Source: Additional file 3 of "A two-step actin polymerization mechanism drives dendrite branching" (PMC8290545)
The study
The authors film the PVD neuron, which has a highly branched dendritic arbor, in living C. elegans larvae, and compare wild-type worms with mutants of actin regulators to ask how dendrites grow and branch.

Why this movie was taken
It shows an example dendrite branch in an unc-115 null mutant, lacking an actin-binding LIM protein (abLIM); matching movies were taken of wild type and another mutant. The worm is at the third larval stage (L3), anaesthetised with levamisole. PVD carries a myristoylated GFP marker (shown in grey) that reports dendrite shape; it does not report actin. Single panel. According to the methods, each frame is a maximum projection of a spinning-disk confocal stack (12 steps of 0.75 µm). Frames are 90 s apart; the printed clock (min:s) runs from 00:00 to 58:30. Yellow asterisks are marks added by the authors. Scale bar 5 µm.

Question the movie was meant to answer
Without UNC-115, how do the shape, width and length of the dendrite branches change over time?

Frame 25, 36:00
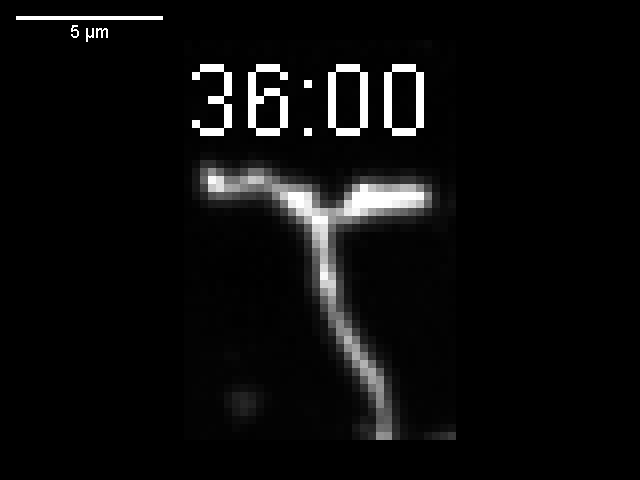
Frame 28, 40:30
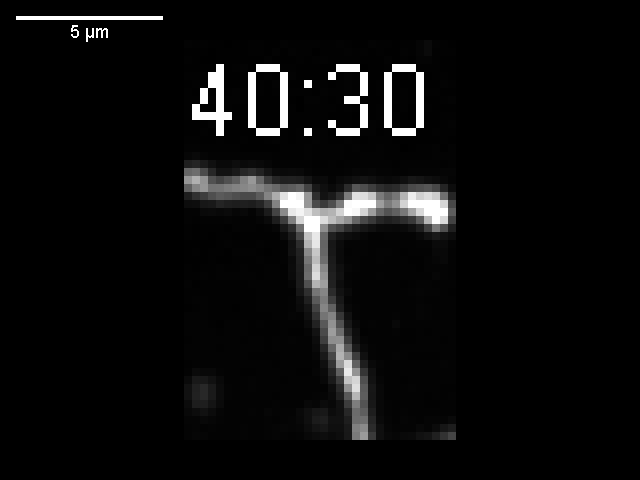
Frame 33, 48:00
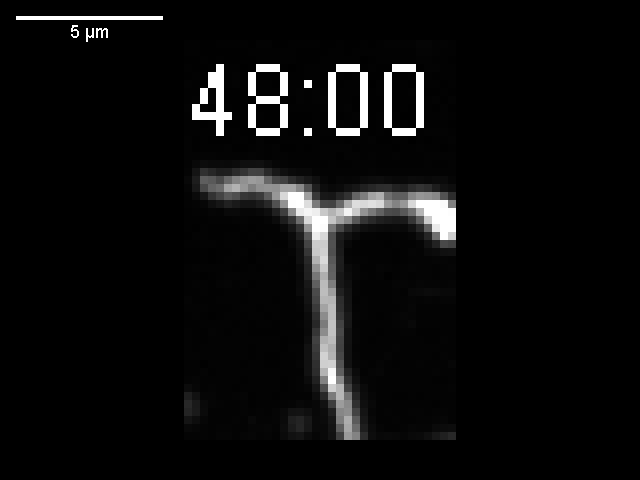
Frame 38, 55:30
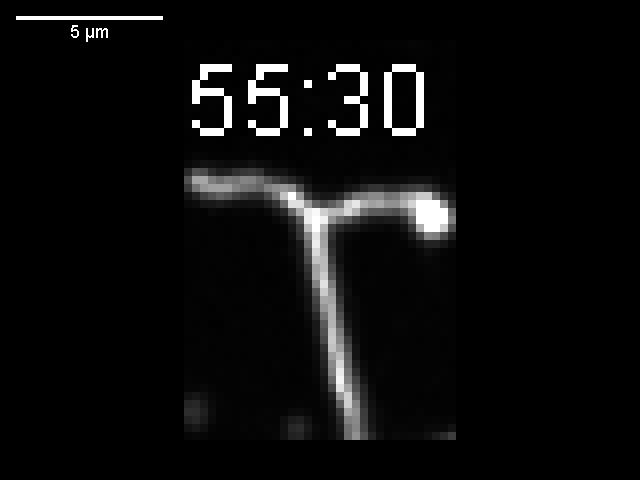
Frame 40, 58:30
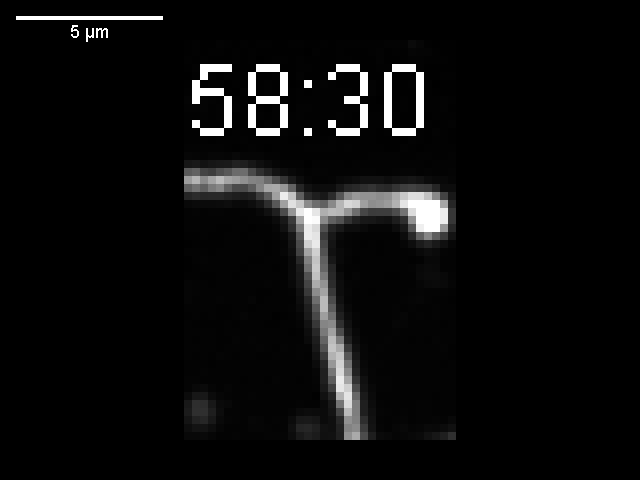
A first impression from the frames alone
A uniformly thick arm pinches into two bulges as it lengthens; the inner bulge then disperses while the end becomes one large bulb. Seen: at 36:00 the short arm is evenly thick. A dim gap appears at 37:30 and deepens through 39:00-42:00, leaving an inner and an outer bulge. The inner bulge then fades from 45:00 to 54:00, and the end becomes a round bulb about 1.3 µm across on a shaft near the stalk's width. Inference: splitting followed by coarsening into one bulb is what a membrane tube under tension does when it pearls. The bulb could then be a passive mechanical product, with UNC-115 loss leaving too little actin scaffold to keep a cylinder. An active growth-cone-like end, a stalled end filling with delivered membrane, or a retraction bulb are alternatives. The notes describe the steps but do not consider a pearling instability with coarsening.

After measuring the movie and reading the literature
Dendrite tip swells as an older swelling fades
In one nerve branch of a worm lacking UNC-115, the tip moved forward and became a large swelling while an older swelling near the base faded over about 20 minutes; this looks more like the usual coming and going of swellings than a tube breaking into beads, but the cause was not tested.

The decisive tests cannot be run here: this movie has no actin or tension readout, there is no second unc-115 movie, and the bulb is saturated. What follows concerns one arm of one branch; its other arm does not do the same.

PVD dendrites make local swellings from which thin protrusions grow. In unc-115 mutants swellings persist but protrusions are mostly lost. The proposal was that a smooth arm pinches into two beads that coarsen into one bulb, as a passive membrane tube would.

The later steps are real. A gap appears at 37:30 and deepens to 40:30. The inner bulge shrinks from 1.1 to 0.7 µm, the stalk's width, and the end becomes a bulb up to 1.3-1.6 µm wide. The fading is not bleaching, because the stalk does not dim.

The starting state was misread. At 36:00 the arm looks even because it is mostly saturated; it still tapers, and the inner bulge was there minutes earlier. The tip then advanced about 0.8 µm in one frame and the outer bulge formed on this new part. A uniform tube did not divide.

Whether the tip takes membrane from the inner bulge is open. In the first 90 s the outer region gains about 2400 units while the inner loses about 330, against simple transfer. From 37:30 to 58:30 loss (2750) and gain (2450) nearly match, in favour. But stalk brightness rises by about 25% over that time, the sum scatters, and the bulb is saturated.

Other movies favour turnover, without repeating the sequence: 0 of 3 show it in full. In unc-34, two bright spots become one tip bulb by about 19 min, and it is gone by about 28 min, with some pull-back of the tip. A wild-type arm gains and loses bright spots over minutes. The left arm of this branch goes from beaded to smoother. Against this, the unc-115 bulb had not reversed by the end.

The authors report equal swelling numbers in wild type and unc-115, and none without the WAVE complex in gex-3. This weakens an UNC-115 link, though it is not a count of tip bulbs. I put turnover at 75% and pearling at 10%.

The paper calls these persistent swellings in this very movie but shows only early frames and leaves unc-115 out of its tip-width plot. What is new is the late order of events in one arm, a small addition to a known behaviour; its mechanism is untested.

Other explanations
1. Passive pearling with coarsening, about 10%. For: inner loss is close to outer gain after 37:30; the bulb persists to the end; bulge spacing ~2.3 µm at 40:30. Against: the start was not a uniform cylinder; the outer region gains first with little inner loss; only one bulge pair; bulges also disappear elsewhere (1 of 1 unc-34 tip tracked). The authors report that swelling number does not differ from wild type (Fig. 2F), which weakens the UNC-115 link but is not a count of tip bulbs. Widths near the resolution limit rule out a wavelength test. Decisive test (tension change, fast unsaturated imaging) cannot be run here.
2. Delivered membrane or endosomes filling a tip, about 8%. For: outer +2396 against inner -326 in the first step; RAB-11 endosomes gather in the primary PVD dendrite's growth cone. Against: part of that gain may be saturated signal spreading out; no marker.
3. Retraction bulb, about 3%. Against: tip still 4.4-4.7 µm from the junction at 49:30-58:30, though the crop edge hides any longer reach earlier.
4. Focus, projection or drift artefact, about 4%. For: brightness of stalk and arm fluctuates between frames. Against: the trend holds over 20 min, with flat background.

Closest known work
Nearest, opened: PMC8290545 (source). Same marker, same branch, same type of structure (persistent tip and shaft swellings in unc-115). Left as new: only the late order of events in this one arm, with its measurements. Opened at passages: PMC11706780, mouse axon nanopearling, ~200 nm varicosities on a ~60 nm cable, attributed to membrane mechanics, not altered by latrunculin A or cytochalasin D; same proposed physics, but far smaller and in axons. PMC9524629, CHDP-1 and actin in PVD dendritic growth cones; no such sequence in the passages read. PMC7375809, RAB-11 endosomes and MTOC in the primary PVD dendrite growth cone. Not opened (abstract only): PMC2762468, UNC-115, UNC-34 and Arp2/3 in axon growth cone filopodia; PMC12114523, dynamic neurite calibre in zebrafish.

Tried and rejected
Bleaching: rejected, since stalk and background do not fall. Boundary choice: same direction for four boundaries. Strict mass balance: failed as a test (saturation, crop edge, stalk brightness up about 25% from 37:30 to 58:30, sum scatter 9731-11644). Automatic widest-point measure across movies: dropped, as it often picked the junction or an edge, and the clock in file 9; so no cross-genotype bulb width is given. First unc-34 profile missed the tip and was redone. Files 4 and 6 could not test the sequence. Pearling wavelength: not testable at 0.274 µm pixels.

